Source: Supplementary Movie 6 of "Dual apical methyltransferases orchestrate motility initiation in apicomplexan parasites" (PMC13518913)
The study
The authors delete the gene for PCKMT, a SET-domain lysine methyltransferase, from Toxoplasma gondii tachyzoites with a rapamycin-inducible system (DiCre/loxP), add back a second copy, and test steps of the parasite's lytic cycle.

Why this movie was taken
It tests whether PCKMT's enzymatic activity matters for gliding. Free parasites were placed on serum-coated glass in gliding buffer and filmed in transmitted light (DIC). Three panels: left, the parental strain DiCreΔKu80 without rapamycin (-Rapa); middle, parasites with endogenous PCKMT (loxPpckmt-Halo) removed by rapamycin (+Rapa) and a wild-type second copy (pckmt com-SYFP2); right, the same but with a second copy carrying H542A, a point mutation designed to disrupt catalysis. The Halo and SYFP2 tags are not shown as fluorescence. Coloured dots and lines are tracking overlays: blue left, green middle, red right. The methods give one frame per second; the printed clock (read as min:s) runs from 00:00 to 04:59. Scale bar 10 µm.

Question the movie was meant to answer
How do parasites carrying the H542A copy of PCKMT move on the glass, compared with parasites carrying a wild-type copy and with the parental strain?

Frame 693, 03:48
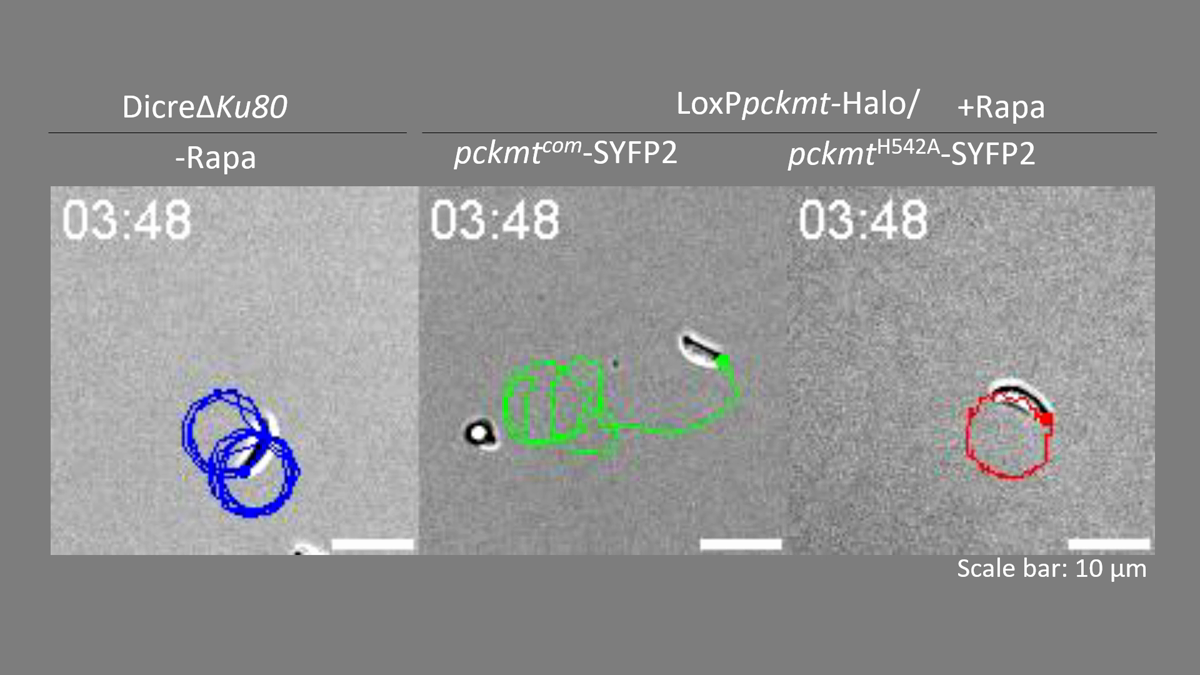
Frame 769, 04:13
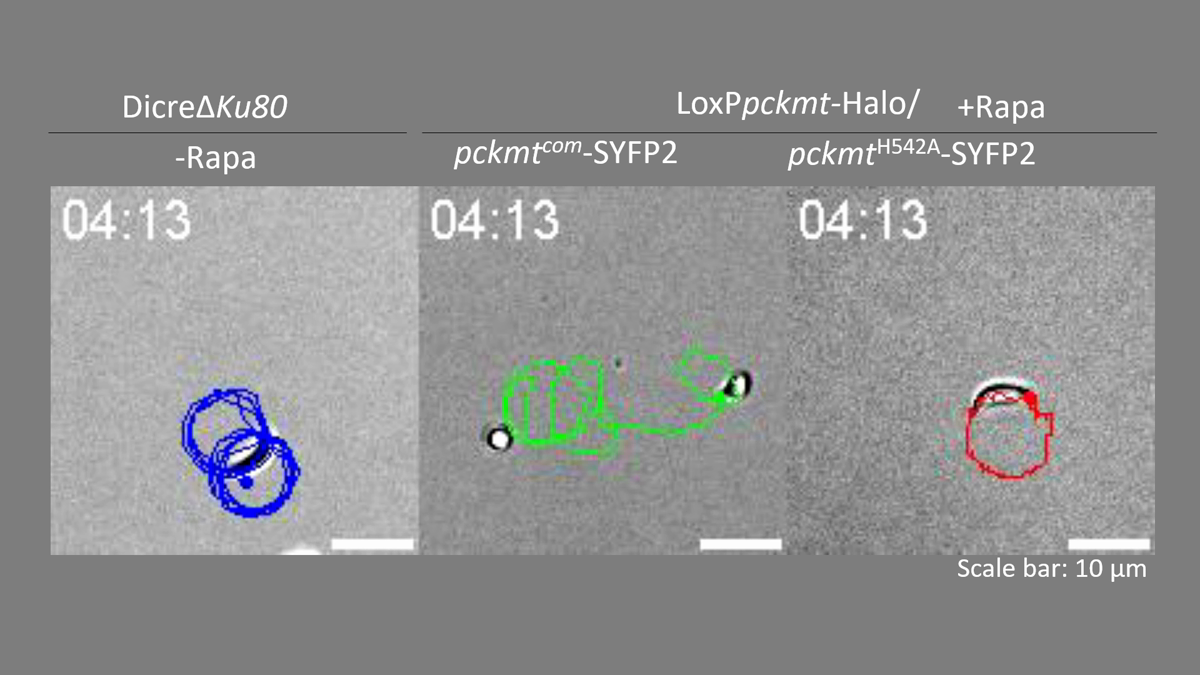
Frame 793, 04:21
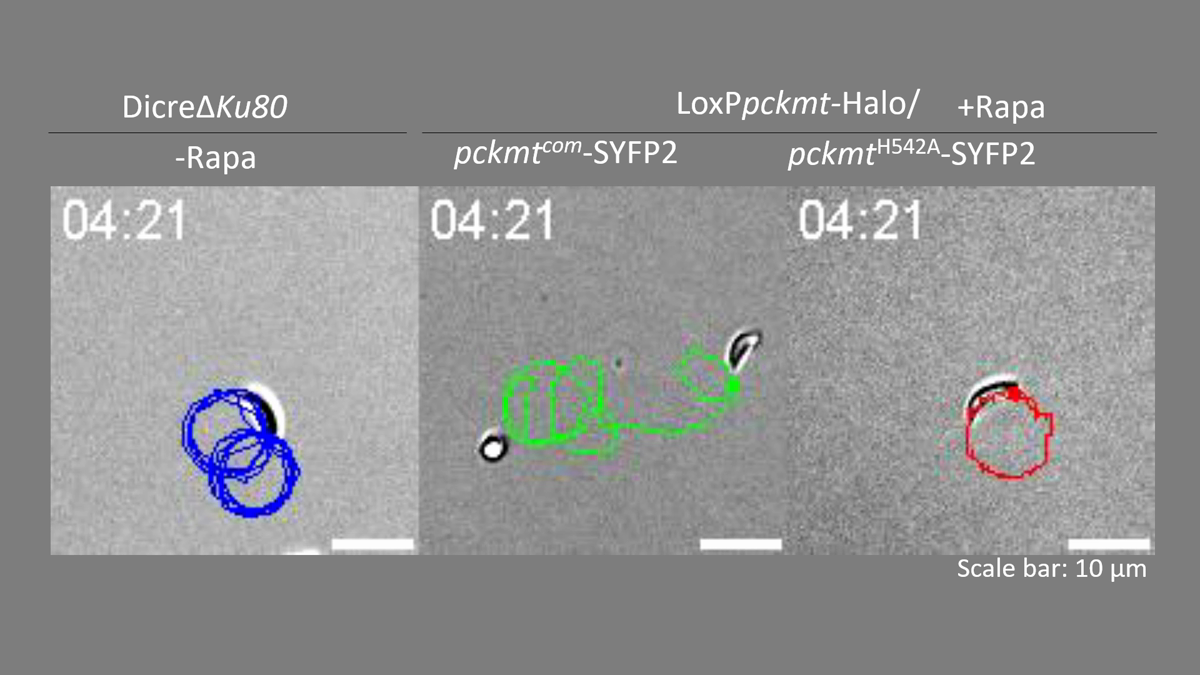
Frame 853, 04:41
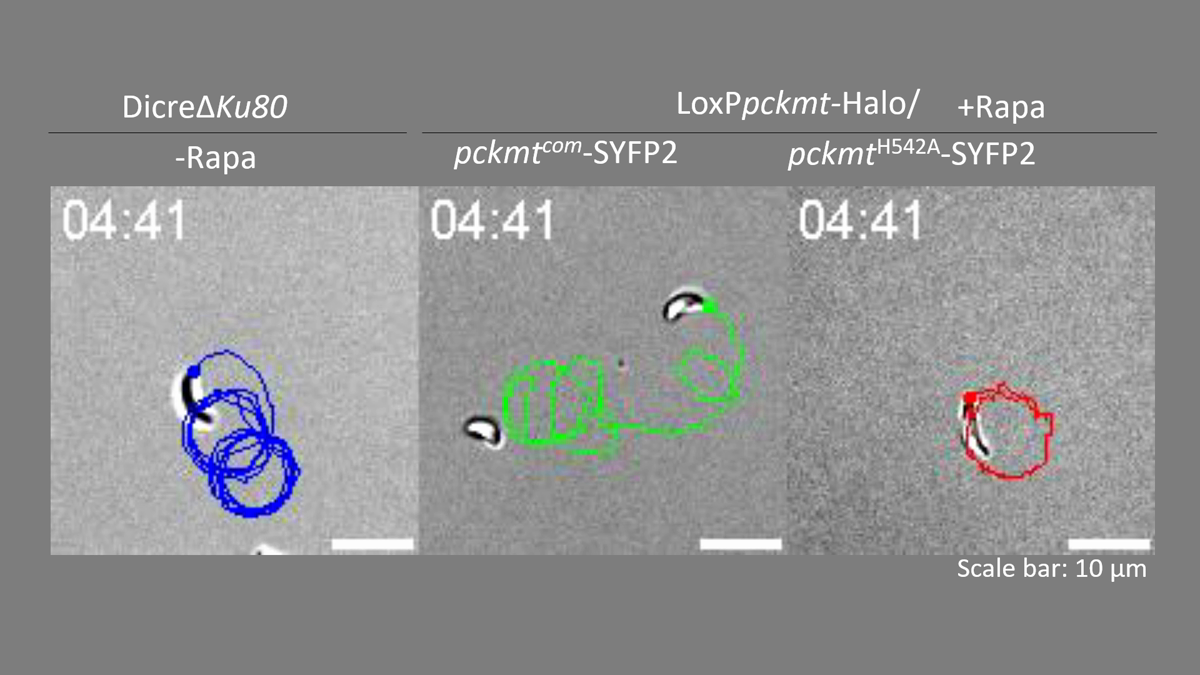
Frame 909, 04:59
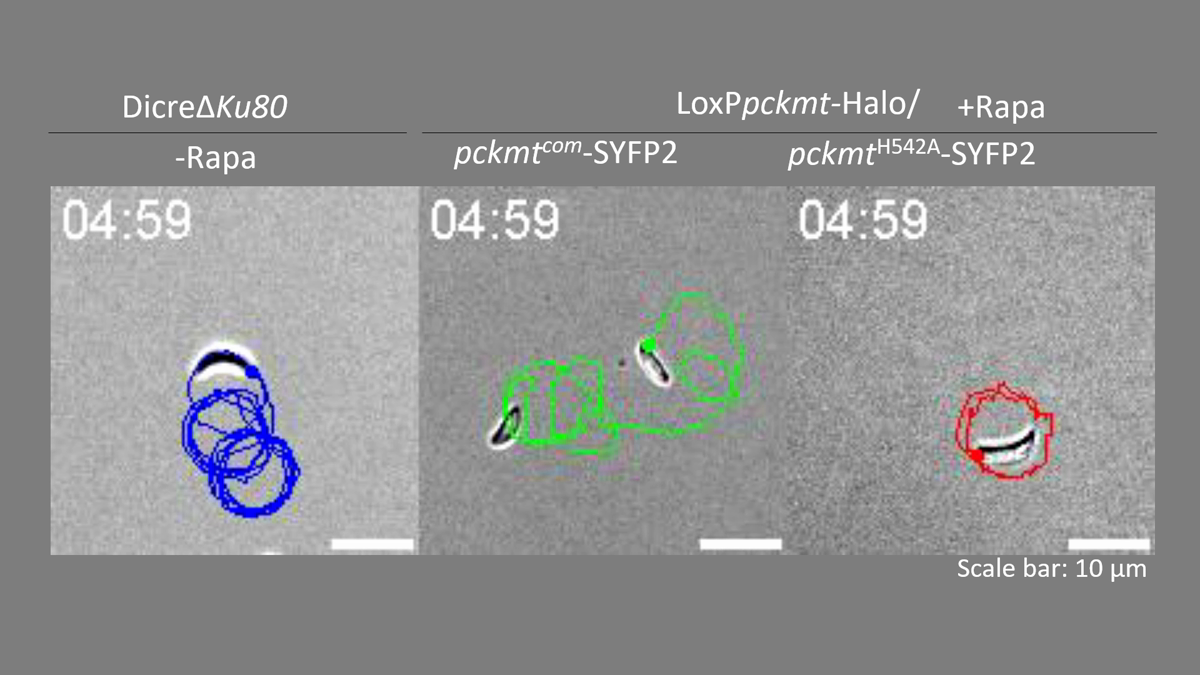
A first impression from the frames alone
H542A parasite speeds up late, mainly once its body is over ground it has already crossed. Seen: the first lap took over four minutes, mostly at 0.1–0.2 µm/s with long rests. After about 04:05 the pushes become closer and stronger. Between about 04:45 and 04:57 the rear moves at roughly 0.4–0.9 µm/s, overlapping the complemented parasite. Inference: the mutant's motor is not capped at a low speed. Engagement is intermittent, contacts release late, or activation builds slowly. A further guess is that the second lap is easier because the first deposited shed adhesin or membrane on the glass. Slow warm-up would give the same timing, and this is one cell.

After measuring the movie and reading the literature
One mutant Toxoplasma cell glides faster near the end
One Toxoplasma parasite carrying a mutant enzyme crept round a circle for four minutes and then glided two to three times faster for the last 50 seconds; a long burst of stop-and-go gliding is the likeliest reason, but a single cell cannot show the cause.

What cannot be tested comes first: the clip has one H542A parasite, no activity reporter, and five of the ten minutes the protocol records. The cause of its late speed-up is therefore inference.

The speed-up itself is real, in 1 of 1 H542A cell. The body averages 0.117 µm/s until 165 s, 0.105 until 245 s, then 0.19 and finally 0.31-0.33 µm/s. Rests of up to 20 s punctuate the first 245 s and then vanish. The same 170° of circle takes 105 s in the first lap and 47 s in the second. An overlay-free body track agrees with the dot, and all 300 images are unique. The rear's 0.61 µm/s at the end overlaps the complemented cell (median 0.50), but the body moves at half that speed while the rear swings outside the circle.

Was the old trail helping? Some measurements favour it. Speed averages 0.284 µm/s when over 70% of the body is on old ground, against 0.117 below 10%, and the correlation is 0.45 after 245 s. But overlap rises with time, so the two are confounded. The front meets old ground at 177 s, about 70 s before the rise, and speed at 10-70% overlap is only about 0.126 µm/s. Before 245 s the correlation is 0.06. The circling PCKMT-depleted cell of Movie 4 shows the reverse: 0.346 µm/s on fresh ground and 0.047 on old, where it finally stops. Trail help is unlikely, not excluded.

Gradual warm-up finds little support: there is no trend before 245 s, and 0 of 3 depleted cells speed up late. A sudden delayed switch remains possible.

The simplest reading is stop-and-go motor engagement with a long final burst. Lap 1 already holds bursts near 0.5 µm/s, and 1 of 3 depleted cells reaches 1.2 µm/s (dot) or 0.9 (body); the other two stay below about 0.33. Against it, the last 50 s is the only stretch of that length without a rest, and shuffling gives P from 0.006 to 0.50 depending on assumed burst length. FRM1 is retained in only some H542A parasites, a possible but untested source of bursts.

The paper reports partial rescue and plots one speed and one distance per parasite, not speed through time. The nearest opened precedent is the myoA knockout, which stops for minutes and then makes another semicircle. What is left as new is one cell's final 50 s, of low interest until the authors' full recordings are plotted as speed against time.

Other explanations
1. Slow warm-up or delayed activation (about 20%).
FOR: a single late rise without rests; the protocol records 10 min and the clip shows 5.
AGAINST: before 245 s speed has no trend with time (rank correlation -0.07). 0 of 3 depleted cells speed up late. A sudden switch, rather than a ramp, is not excluded.

2. Easier gliding over its own trail (about 8%).
FOR: body speed averages 0.284 µm/s when over 70% of the body is on old ground, against 0.117 at under 10%. Overlap and speed correlate over the whole movie (0.38) and after 245 s (0.45). The rise starts as the rear completes the lap.
AGAINST: the front meets old ground at 177 s, about 70 s before the rise. At 10-40% and 40-70% overlap speed is only 0.125 and 0.127 µm/s. Before 245 s the correlation is 0.06. The depleted cell averages 0.047 µm/s at over 70% overlap against 0.346 at under 10%.
Not decisive: the lap-2 centroid path is offset by up to 1.2 µm outwards then 2.2 µm inwards, but the body mask still overlaps old ground by 76-81%.

3. Change in attachment or posture (about 10%).
FOR: the rear swings out, the body cuts inside and its DIC fringe changes at frames 877-911.
AGAINST: speed rose from 245 s, before this.

4. Tracking or splice artefact (under 3%).
AGAINST: an overlay-free body track agrees; 300 unique images.

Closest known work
NEAREST: PMC3954763 (opened, passages read): myoA knockout tachyzoites on serum-coated dishes usually stop after about 14 µm for several minutes, then make another semicircle; speed is given per 'motility boost'. Same: long stops and renewed runs on circles in a motility mutant. Left as new: only that one PCKMT-H542A cell runs without rests for its last 50 s.

PMC5242020 (opened, passages): act1 and mlc1 knockouts that still move show near-normal circular gliding. Same: moving mutants need not be slow. Differs: gene, population averages.

PMC9436145 (opened, passages): loss of preconoidal Pcr2 gives fitful movement with pauses over 11 s. Differs: 3-D gel, egress, invasion.

PMC6372287 (opened, passages): FRM1 depletion blocks gliding trails. Differs: no residual gliding.

PMC3164638 (opened, passages): AKMT mutant; no speed-time pattern in the passages read.

No paper on T. gondii speeding up over its own trail appeared in checks (titles and abstracts only).

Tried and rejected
- First dot trackers locked onto trail crossings and were discarded for one tied to the DIC body, cross-checked by body alone.
- Body tracking failed for the complemented cell, the Movie 4 control and two depleted cells. The complemented dot was re-tracked, the two depleted cells are dot-only, the control is not used. The parental dot track is approximate.
- My first estimate that the front meets old ground at 146-167 s was replaced by a measurement, 177 s.
- My argument that lap 2 misses the old track was weakened: mask overlap stays at 76-81%.
- Gradual warm-up over 0-245 s: no trend.
- A significance claim was dropped because P runs from 0.006 to 0.50 with block length.

